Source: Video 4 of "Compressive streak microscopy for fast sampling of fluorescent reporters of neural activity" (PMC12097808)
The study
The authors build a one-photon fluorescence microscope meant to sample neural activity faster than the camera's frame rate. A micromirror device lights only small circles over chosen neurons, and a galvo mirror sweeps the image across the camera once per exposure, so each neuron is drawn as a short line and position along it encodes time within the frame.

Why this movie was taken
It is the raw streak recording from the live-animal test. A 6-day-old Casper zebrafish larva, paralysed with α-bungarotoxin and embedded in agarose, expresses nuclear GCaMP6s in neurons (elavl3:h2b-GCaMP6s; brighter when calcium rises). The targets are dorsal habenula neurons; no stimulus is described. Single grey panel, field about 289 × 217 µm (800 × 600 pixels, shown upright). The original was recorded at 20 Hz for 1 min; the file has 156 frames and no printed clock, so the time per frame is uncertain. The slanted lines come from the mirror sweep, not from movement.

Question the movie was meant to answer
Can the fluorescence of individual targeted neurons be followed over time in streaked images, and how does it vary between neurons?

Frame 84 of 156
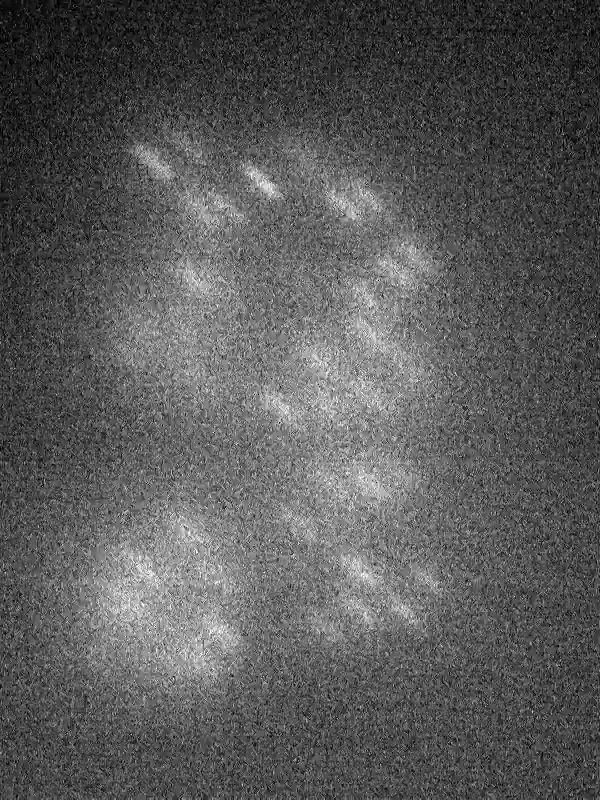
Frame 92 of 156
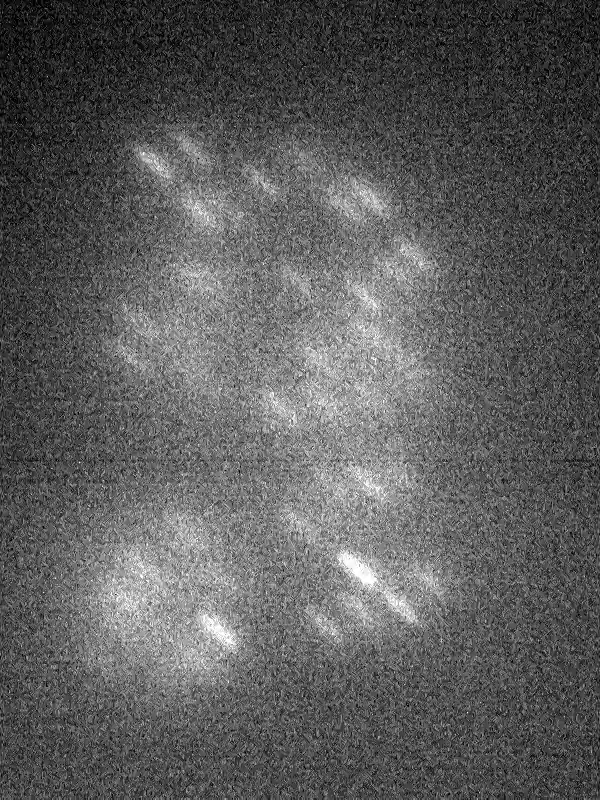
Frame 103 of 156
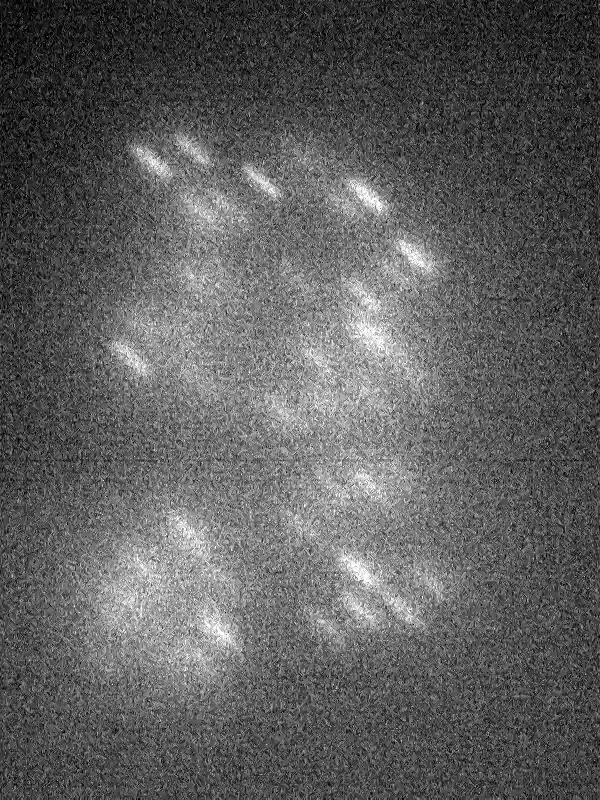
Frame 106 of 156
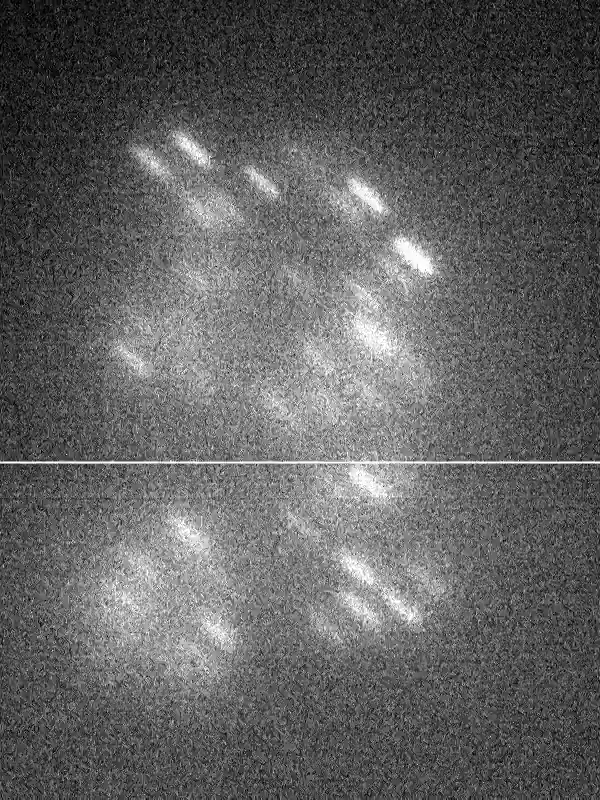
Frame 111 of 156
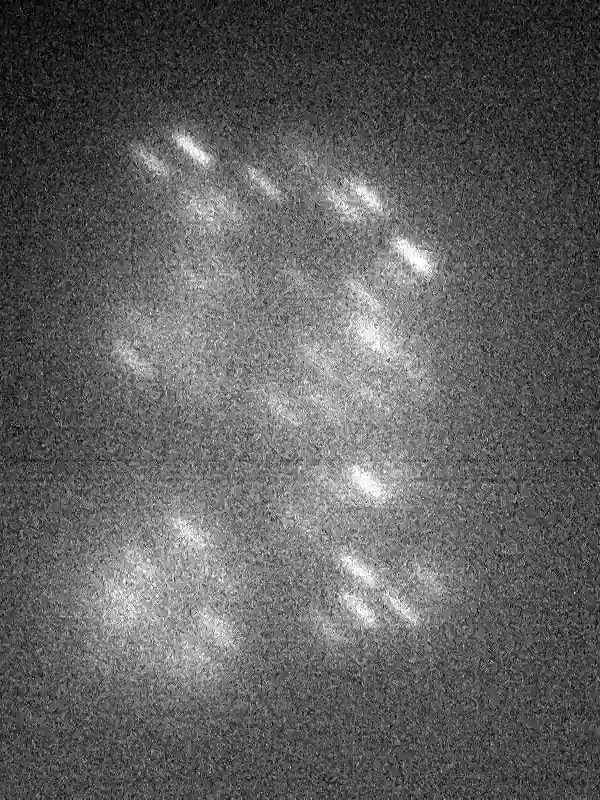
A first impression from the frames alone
Near-simultaneous onsets spanning both clusters, twice within about a dozen frames, with partly different members. Seen: about ten neurons step up at frame 92, and about as many, partly different, at frames 103-104. Targeted neighbours stay flat or fade: the edge neuron fades through frame 92, and the brighter outer-pair cell and smaller-group leader fade at 103. Known: habenular neurons fire without stimulus and forebrain input can drive this. Inference: a broad input recruits a changing subset of cells, possibly on both sides of the brain. A changing subset is more informative than one fixed synchronous group, because it implies either several inputs or cell-specific readiness. Weaker candidates are frames 21, 121 and 142.

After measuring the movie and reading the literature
Shared brain-cell brightening, timing distorted by missing frames
Twice in one fish, several brain cells brightened at roughly the same time, but the video file has lost about nine frames around these moments, so at least the first sudden one-frame jump looks sharper than it was.

What speaks against the finding comes first. The file lost about nine frames just where the two events lie, so its frame-by-frame timing cannot be trusted there, and results for the second event change with where the lost frames are placed.

The brightening itself is real. With local background removed, frames 92 and 103 are the two largest of 155 changes: 9 of 42 targets rise at 92; at 103, 6 rise and 2 fall. Without the authors' crosstalk targets, 9 of 36 and 7 of 36 respond, in both lobes, with one cell each in the hazy patch. The image barely moves. The edge neuron does not fade at 92; it rises slightly.

The clock comes from a camera fault. Eleven flashed lines in the file match eleven spikes on the seconds axis of Fig. 5c. Frames are normally about 0.36 s apart, but 81-93 and 93-106 lack about five and four. The first gap is well placed: neuron 2's onset fits only if the loss comes after frame 90, and neuron 4's 1.3 s rise is squeezed into one step at 92. The second is not: neuron 1's ramp argues against a loss exactly at 103, and noise jumps are no proof, since 21 and 76 show them without comparable lost time.

Some co-onsets survive on the paper's intact clock: 3 of 7 plotted cells start near 34.2 s and 4 of 7 at 39.7-40.2 s, while neuron 2 leads the first group by 1.3 s and neuron 0 the second by more than 2 s. Against shifted traces, with gaps at 92 and 103, 9 of 32 cells rise within 2.1 s at each event (p about 0.016). Without crosstalk cells the first holds (9/27, p=0.003-0.005) and the second does not (7/27, p about 0.16); at 2.8 s neither does (8/27, p=0.12-0.14). Moving the second gap to 99 makes the second event significant (8/27, p=0.027 at 2.1 s). Neither lobe alone is significant.

The idea of a changing, cell-specific subset gets no support: four cells are shared where chance gives 3.2. A common or forebrain input was not tested. Video 5 has one weak comparable peak (8/26, p=0.04), Video 3 none.

Loosely shared spontaneous habenular activity with near-zero covariance is already described (PMC9450562), and Fig. 5c plots some of these co-rises without comment. What remains is an ordinary case in one fish and a caution about the video file. The timestamped 20 Hz recording would settle it.

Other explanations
1. Frame-synchronous recruitment by a broad input. For: p<0.001 on the file clock (9/32 twice); if the second gap lies before frame 103, the second event keeps this (8/27, p<0.001). Against: the first gap hides about 2 s; n2 leads by 1.3 s and n0 by more than 2 s. About 12%.

2. Independent transients coinciding, plus gaps. For: second event p=0.13-0.17 without crosstalk cells when the gap is at 103; both p=0.12-0.14 at 2.8 s; neither lobe alone significant (5/17, p=0.40; 4/13, p=0.80); overlap at chance. Against: first event 9/27, p=0.003-0.005 at 2.1 s; count variance p=0.0005; 3/7 and 4/7 co-onsets in Fig. 5c. About 13%.

3. Crosstalk or out-of-focus haze. For: one-photon imaging; background rings rise 5.6 units at 92 and 2 at 103; removing six crosstalk targets weakens the second event. Against: steps of 15-57 units remain after ring subtraction. Contributor; about 4% as the main cause.

4. Movement, focus or lamp change. Against: shift <=0.5 px, image corners steady, cells rise and fall together at 103. Axial shift and an activity-independent label cannot be tested in these files. About 1%.

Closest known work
PMC9450562 (passages opened), the nearest: two-photon spontaneous activity in resting larval zebrafish habenula, 152-252 neurons. Same: structure, larval stage, no stimulus, population events (avalanches); spike-count covariance near zero, 'reverberating' rather than fully asynchronous. It cites Bartoszek et al. 2021 for forebrain drive (not found in the searches, not opened). Differs: population statistics, not two specific events spanning two lobes. Left as new: only these two instances in one fish, plus the missing-frame caution.
PMC3969106 (passages opened): lateralised light and odour responses in the habenulae. Differs: evoked, not spontaneous. It lists Jetti et al. 2014, on spontaneous activity in spatially organised habenular microcircuits, in its references (not opened).
PMC5670518 (abstract only): thalamic input carrying light responses.

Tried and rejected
- Corrected from my first version: the claim that both gaps sit exactly at 92 and 103 and that noise jumps mark them. Jumps at 21 and 76 come without comparable lost time, and the second gap is not pinned.
- Duplicate or blended frames: none; neighbour noise correlation 0.03-0.09.
- Lateral motion: rejected.
- Uniform file clock for shift tests: rejected, since skipped time steps all cells at once.
- Short windows with interpolated gaps: conservative, reported anyway.
- Overlap as cell-specific readiness: at chance.
- PMC8612739: wrong guess, unrelated paper.
- p values are not corrected for the several windows, thresholds and gap positions tried.

